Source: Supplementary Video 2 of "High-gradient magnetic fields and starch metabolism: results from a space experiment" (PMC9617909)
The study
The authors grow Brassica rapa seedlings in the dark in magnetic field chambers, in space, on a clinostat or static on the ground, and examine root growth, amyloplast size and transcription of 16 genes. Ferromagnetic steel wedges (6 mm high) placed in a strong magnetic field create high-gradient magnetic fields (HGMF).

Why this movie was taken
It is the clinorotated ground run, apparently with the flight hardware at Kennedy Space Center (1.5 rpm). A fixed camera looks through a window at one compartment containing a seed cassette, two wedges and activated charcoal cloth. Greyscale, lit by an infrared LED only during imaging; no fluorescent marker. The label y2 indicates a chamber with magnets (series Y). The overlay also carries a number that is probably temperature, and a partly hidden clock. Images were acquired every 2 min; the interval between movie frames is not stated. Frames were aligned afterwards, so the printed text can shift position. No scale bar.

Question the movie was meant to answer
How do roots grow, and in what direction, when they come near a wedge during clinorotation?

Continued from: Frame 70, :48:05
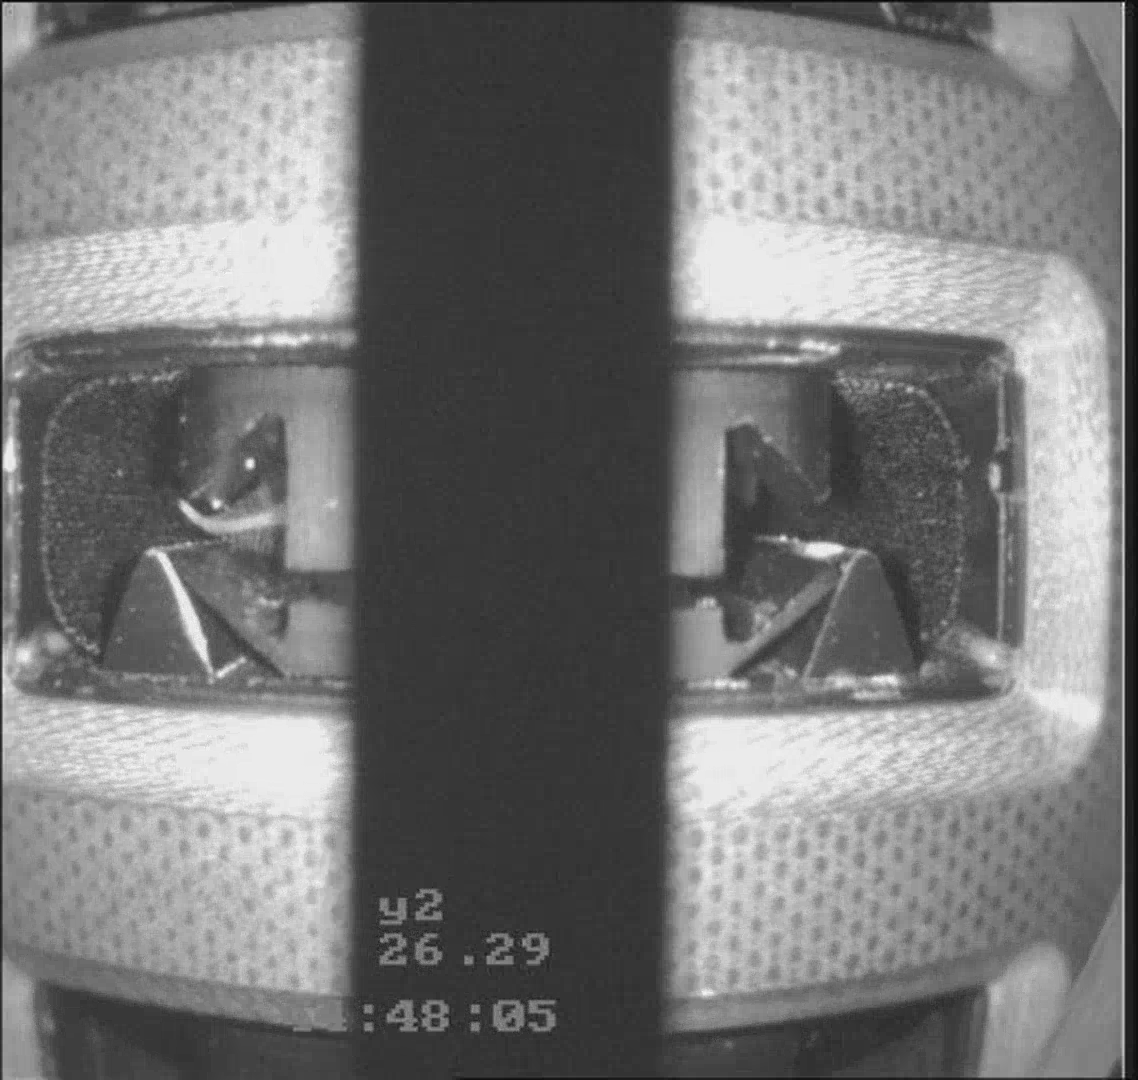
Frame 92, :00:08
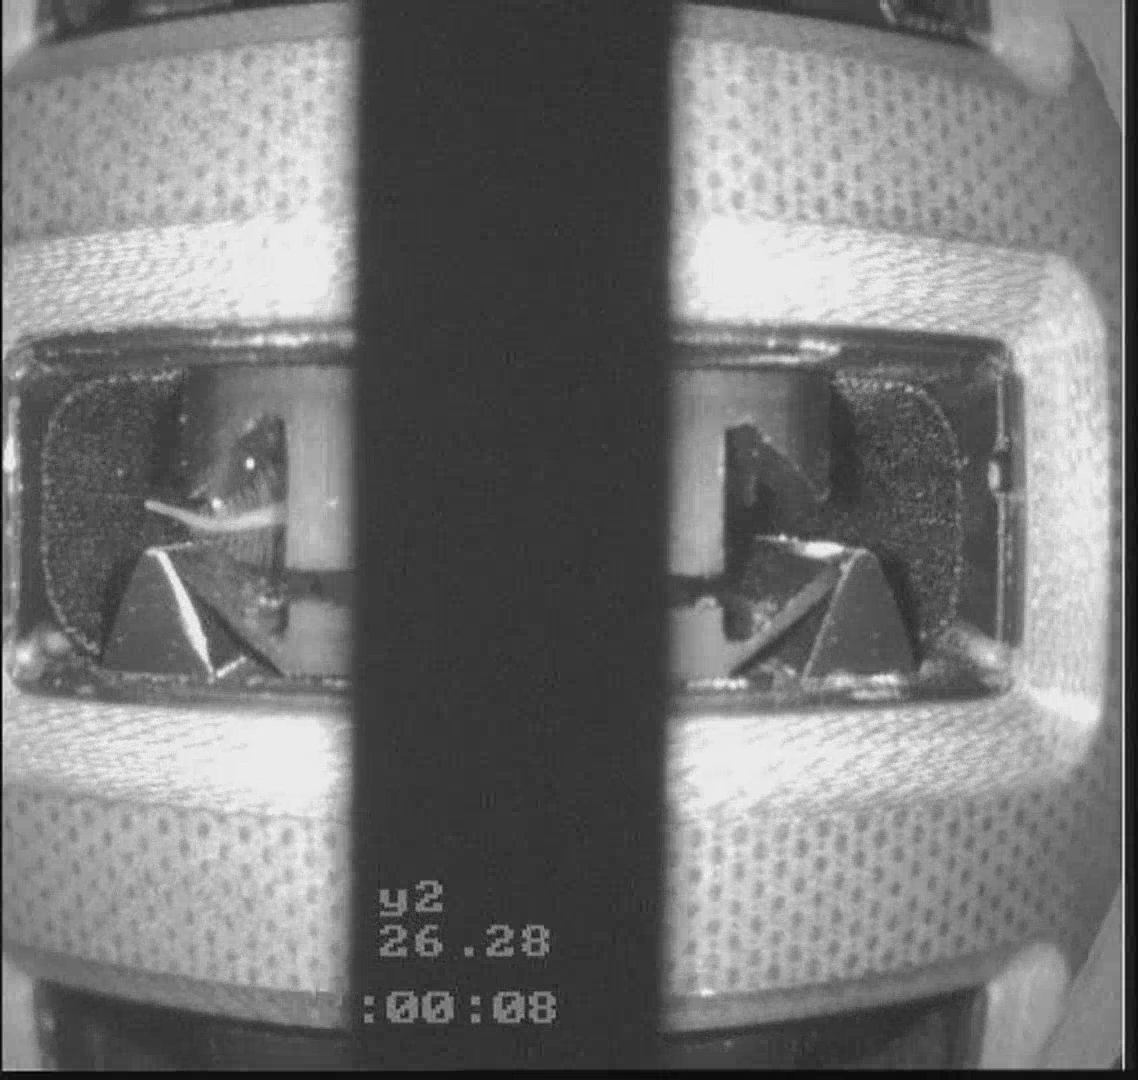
The root keeps growing but has undone much of its turn: the bend away from the wedge has fallen from about 60° to 30°. Most of this happened in the first 30 min, when the heading dropped from 47° to about 15° and the raised tip came back some 0.7 mm towards the steel. Tissue that had been lifted moved too, so the bend itself opened, probably because cells on its inner flank elongated more. The tip then grew outward for over an hour at only 6–15° from the wedge's ridge-to-cassette level, giving the root a slight S shape. By the end it was turning away again, to about 17°.

In other roots, sensing of their own curvature straightens a bend and damps overshoot (PMC10773994). Here the tip may also have passed into a shallower gradient. Circumnutation or rotation out of the viewing plane could look similar, so the reversal weakens a purely magnetic reading without excluding it.

Exposed length rose by roughly 1.4 mm to about 6.9 mm, or 0.6 mm per hour. Fine streaks fringe both sides of the older part, supporting root hair outgrowth where elongation has ended. The other wedge still has no clear root.

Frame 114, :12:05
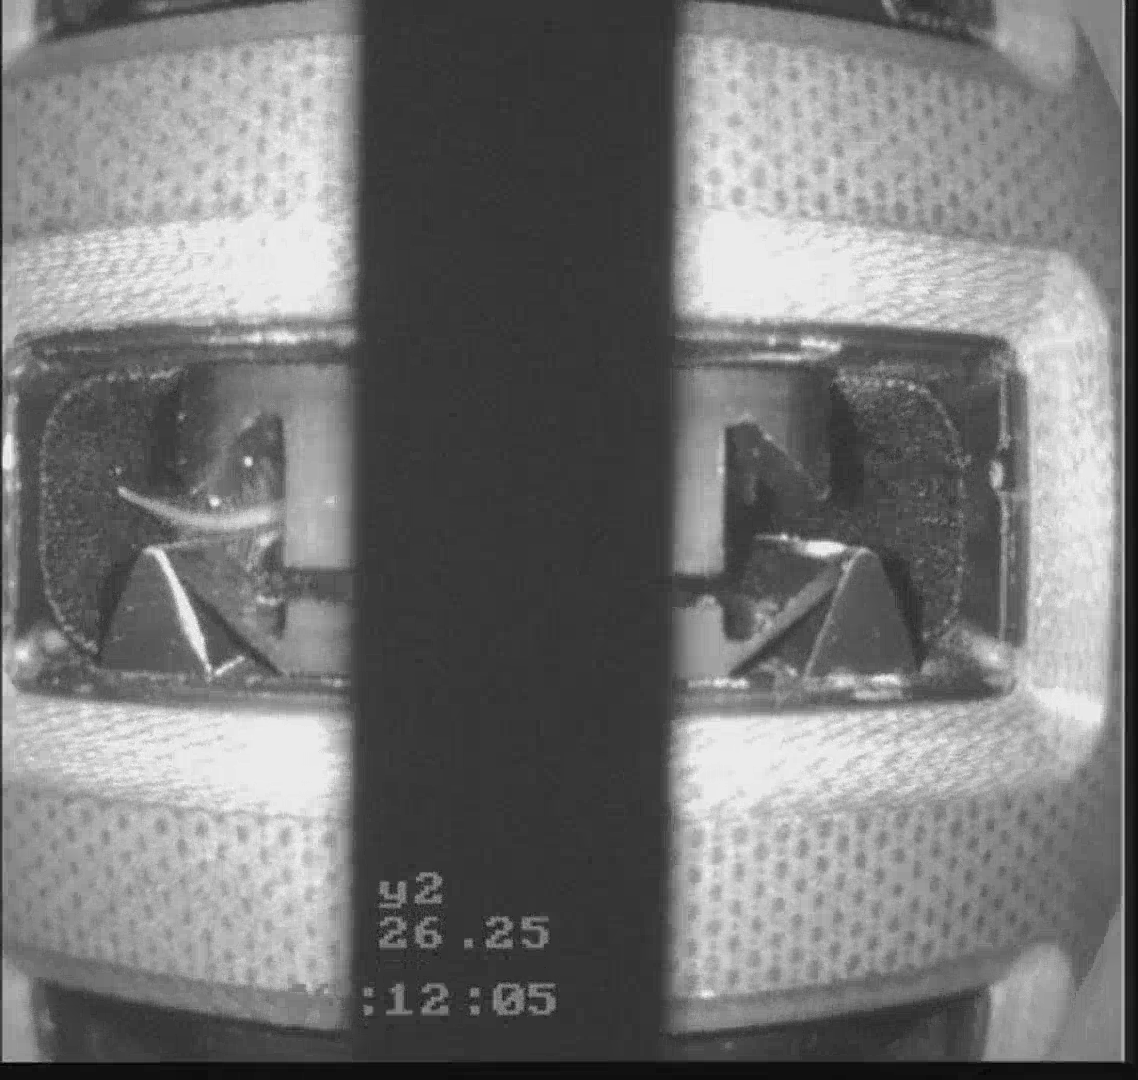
The first root keeps growing outward from the cassette and has carried on its gentle turn away from the wedge, while a second root has almost certainly begun to emerge below it. The first root added about 1.4 mm, or 0.6 mm per hour, so growth is not slowing. The new part passes almost through the tip's former position, as expected when cells elongate only just behind the cap and older tissue stays put. The tip's heading rose from about 17° to a maximum near 35° away from the steel, then eased to about 30°, and the tip now stands some 0.6 mm farther above the ridge.

The straightening therefore did not continue, and this swing is smaller than the first. The overall bend is a smooth arc of roughly 40°. A weak magnetic push on columella amyloplasts could sustain this turn, but the tip now lies beyond the ridge, so circumnutation or a moisture gradient fits as well.

The new body appeared beside the cassette at about :30:05 and has brightened and lengthened in every frame for some 40 min, to about 1–1.5 mm. It slopes at about 30° towards the wedge's inner face. A fainter, steeper streak below it is probably separate, perhaps water or hairs. No root is clear by the other wedge.

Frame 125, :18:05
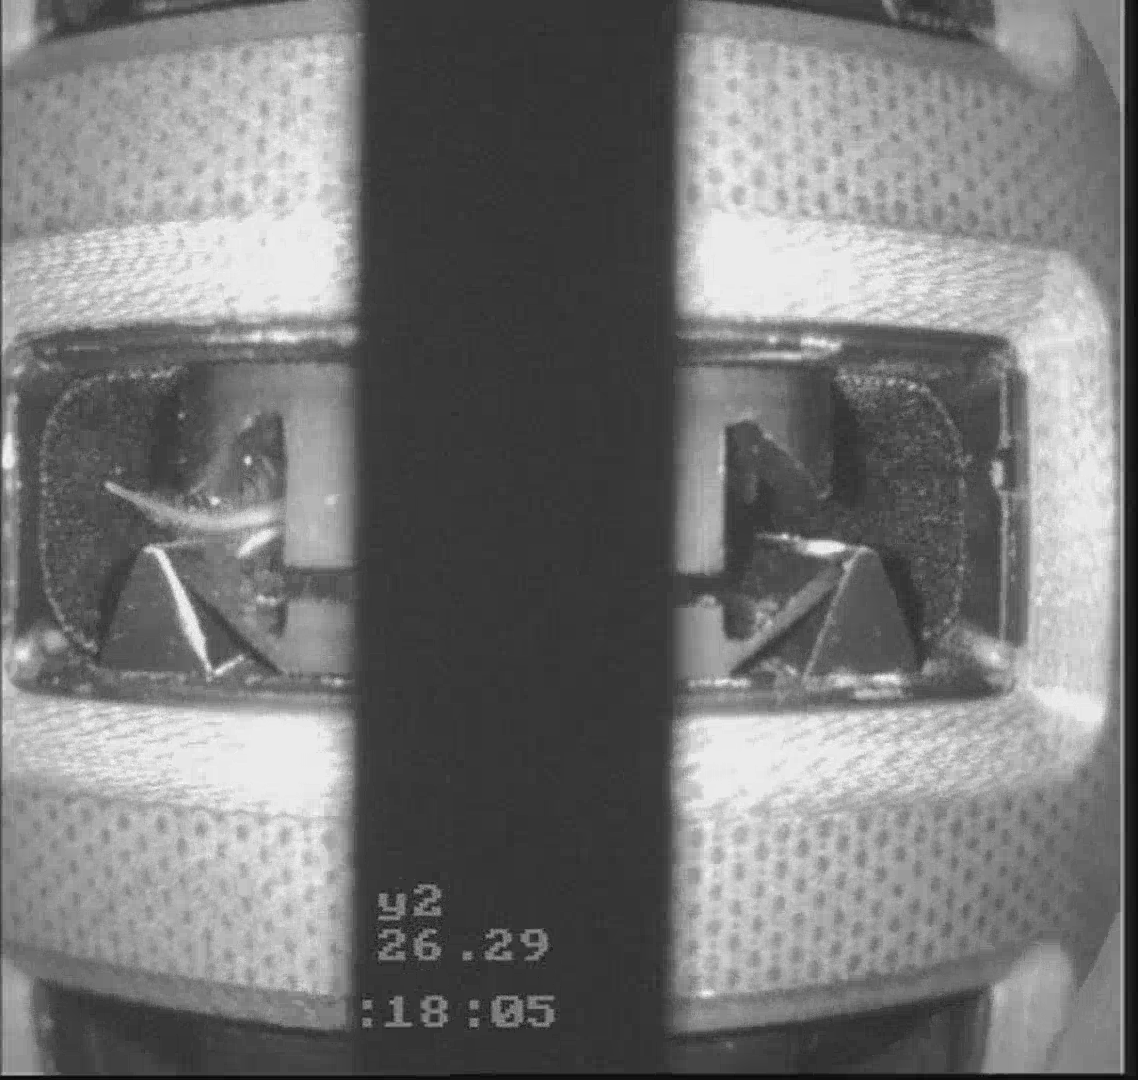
The second Brassica root keeps extending below the first. Its bright, smooth, blunt-ended cylinder has lengthened from about 1.5 to 2.5 mm in 1.1 h, or roughly 0.9 mm per hour, which is close to the first root's pace soon after it appeared. That steady advance settles that it is a root, with cell expansion behind its cap driving the extension. It angles towards the wedge's inner face at about 30° and has held that heading throughout, so no avoidance is evident yet, as with the first root at this stage. Its depth relative to the steel is unknown. The fainter, steeper streak beneath it has faded, so that was not the root.

The first root added only about 0.6–0.7 mm, but over 1.1 h this is the same 0.6 mm per hour as before, so it has not slowed. Its new segment continues nearly straight, at 25–30° away from the wedge, so the renewed turn has not strengthened. Straight growth beyond the ridge fits a weakening magnetic stimulus, but also the end of a circumnutation swing. The other wedge still has no clear root.

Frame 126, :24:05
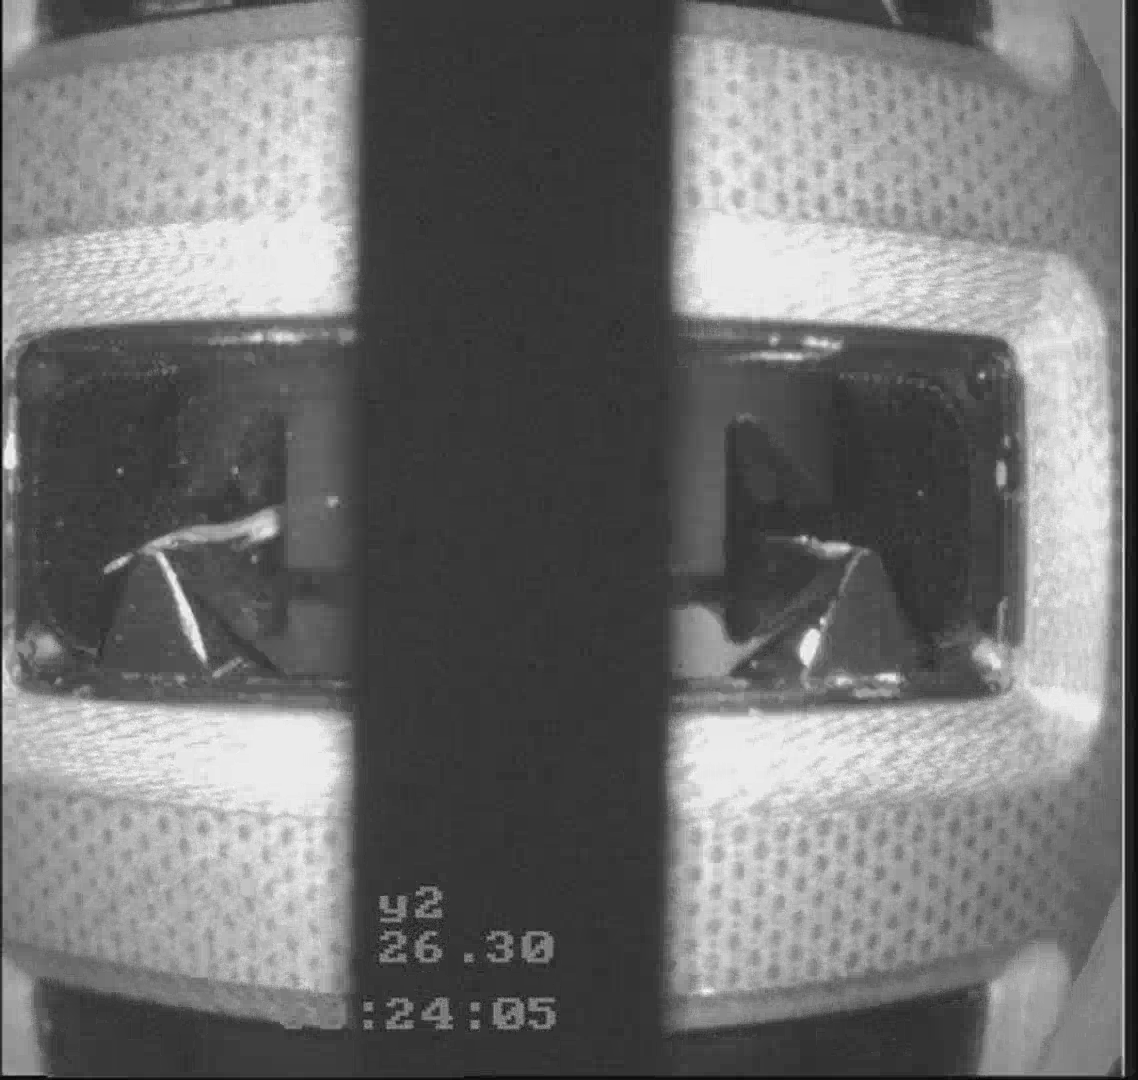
The first root has collapsed onto the wedge, and this is almost certainly not tropic growth. Its whole exposed length has dropped, and its curvature has reversed. It now drapes over the ridge with its tip hanging beyond, at roughly its previous length. Curvature from growth arises in the short elongation zone behind the cap, whereas here mature tissue that had held its place for hours has moved too.

Liquid probably entered the chamber. The charcoal cloth and cassette look darker, as if wetted, new rounded droplets or bubbles sit near the wall and on the other wedge, and the root hair fringe has vanished, probably matted down. Surface tension could pull the root onto the steel. The second root is no longer distinct and may be stuck against the first root's base.

My guess is that fixative or preservative ended the run. A hypertonic solution would also remove turgor and make the root limp, but wilting is not shown directly. The earlier turn away from the wedge still stands; this posture should not be scored as magnetic curvature.

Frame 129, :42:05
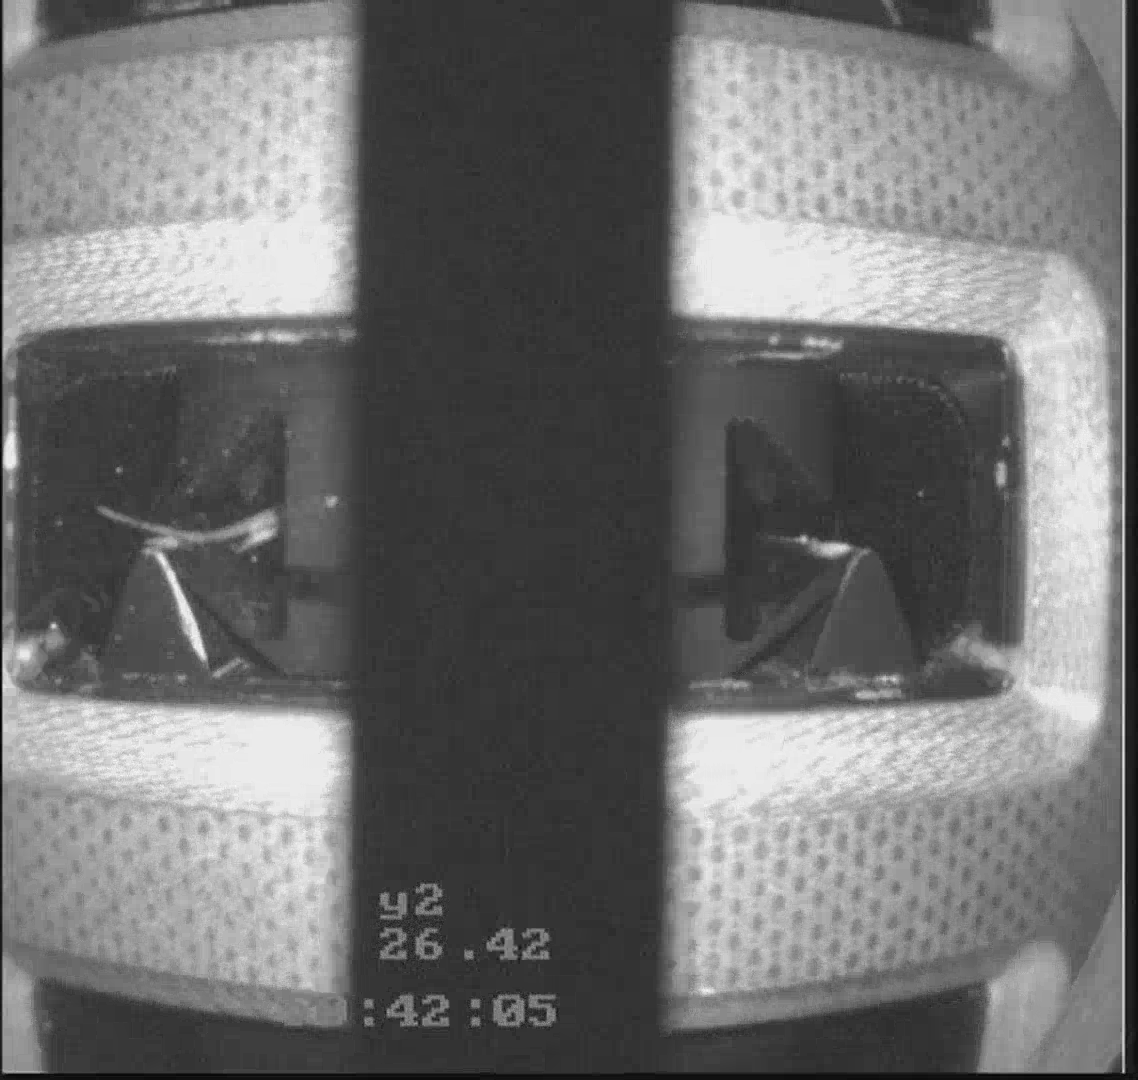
The first root has sprung partly back from the wedge, confirming that its collapse was mechanical. It rises about half of the fallen height within 6 min and settles by :36:05 into an arc that again carries the tip away from the steel. Recovery is incomplete: the tip regains about 70% of its fall and rests roughly 1 mm nearer the wedge's level than before the liquid came. A pale body persists between the root and the end of the ridge, probably trapped liquid, a bubble or matted hairs that still hold it there. Growth at 0.6 mm per hour would add only about 0.2 mm in these 18 min, and the root's length has barely changed, so it was released rather than bending by growth.

The chamber has probably finished filling: the droplet on the other wedge is gone, and large round bubbles appear briefly. Submersion would weaken the surface tension holding the root to the steel, and buoyancy would carry its weight. The return of a similar bend suggests that the earlier turn was built into the cell walls, although flow and the remaining attachment may shape this arc too.

My suggestion of a limp, wilted root now looks doubtful. Fixation remains a guess; whether the cells are alive cannot be seen. The second root reappears as a short blunt stub beneath the first root's base.

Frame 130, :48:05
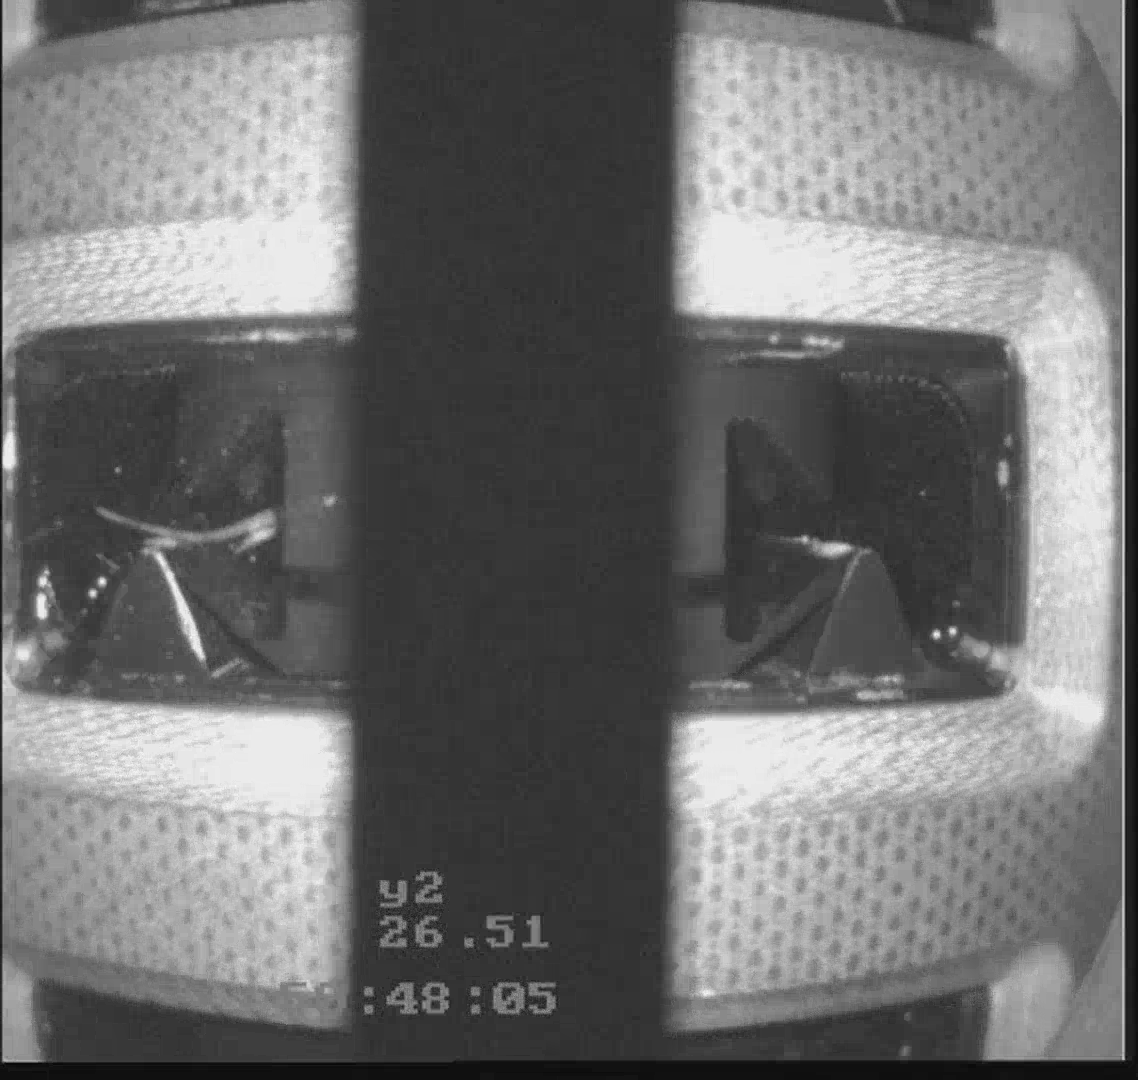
The first root holds its released posture. Its arc still carries the tip away from the steel, and the second root remains a short stub beneath its base. Neither has moved detectably. Even a living root growing at 0.6 mm per hour would add only about 0.06 mm in these 6 min, so this pause cannot distinguish living from fixed tissue.

The liquid around the seedlings still seems to be settling: small paired bright spots have appeared near the wall beside each wedge, probably bubbles or a shifting meniscus. Neither root moves with them, which fits a root held by its own wall stiffness in still liquid, helped by whatever still joins it to the end of the ridge. That makes ongoing flow a less likely cause of the arc, though it could have set the posture during release. The reading has climbed from 26.30 at the collapse to 26.51 over 24 min. If it is °C, the liquid or an end-of-run change probably warmed the chamber slightly, by too little to affect growth noticeably. Nothing here adds evidence about magnetic curvature.

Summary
Dark-grown Brassica seedlings extend roots by water-driven cell expansion behind a cap whose amyloplasts normally sense gravity. Clinorotation averages gravity, while the wedge's gradient may push diamagnetic starch away from steel. The clock advances 6 min in every frame, so the record spans 12.9 h.

One root emerged beside the left wedge at about 0.7 h. It showed about 2 mm at 2.4 h (:18:05) and 4 mm at 4.8 h (:42:05), still inclined toward the ridge. It then turned within minutes, reaching 65–70° away from the steel at about 6 h. The bend was easing by 6.9 h (:48:05) and had mostly relaxed by 7.5 h. A gentler turn away began before 9.1 h (:00:08), peaked near 35° at about 10.5 h and settled at 25–30°. Elongation fell from near 1 mm per hour to a steady 0.6. Root hairs probably formed the spreading fringe. A second root emerged at about 10.6 h and reached 2.5 mm by 12.4 h.

Liquid, possibly fixative, apparently entered at 12.5 h. The first root collapsed onto the wedge, then sprang partly back. The companion movie also ends with a darkened, apparently flooded chamber, so this is probably a planned end to the run.

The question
Partly. The first root initially grew toward the wedge, turned sharply away when its tip met the ridge in projection (just after :42:05, 4.8 h), and continued past the ridge with its tip directed away (:00:08, :12:05 and the first late :18:05, 12.4 h). Elongation continued throughout, so neither proximity to steel nor clinorotation visibly stopped growth.

The direction fits magnetic avoidance, and in the companion movie a root also approaches a wedge and then curves away. But this is one root, and its depth relative to the ridge is unknown. Touch also bends roots away from obstacles (PMC7047216), and moisture or circumnutation could turn one too. Amyloplasts are invisible. The second root held a heading toward the wedge until the liquid arrived, and no root approached the other wedge. Postures from :24:05 (12.5 h) onward do not count.

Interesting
First, the root's heading oscillated with shrinking swings: 28° toward the wedge, 68° away, about 6° away, then 35° away, with roughly 4.5 h between the two outward peaks. The companion root shows no such return after its turn. Gravitropic roots can behave as damped oscillators in which curvature sensing limits overshoot (PMC10773994), so this could be a tropic overshoot and correction, or circumnutation. Smaller swings before 3 h, well before the turn, favour some circumnutation. Confidence in the swings is high, in their cause low; track many tips in three dimensions with magnetic and non-magnetic wedges.

Second, a fringe widened around mature root from about 4 h to beyond 9 h, its edge advancing roughly 0.3 mm per hour. It probably reports root hairs elongating in moist air. Arabidopsis hairs in gel medium average 1.3 and peak at 2.3 µm per min, about 0.08–0.14 mm per hour (PMC3792037), so this is fast, and scale is uncertain. Confidence in hairs is fairly high, in rate low. Higher magnification, controlled humidity and a hairless mutant would test this.

Third, the root regained an away-pointing arc after being pulled flat, recovering about 70% of its fall, which suggests that differential growth had fixed curvature into its walls. Confidence is moderate, because flow and residual attachment to the ridge may have shaped the arc. Deflect and release living, plasmolysed and fixed roots, comparing their recovered shapes.

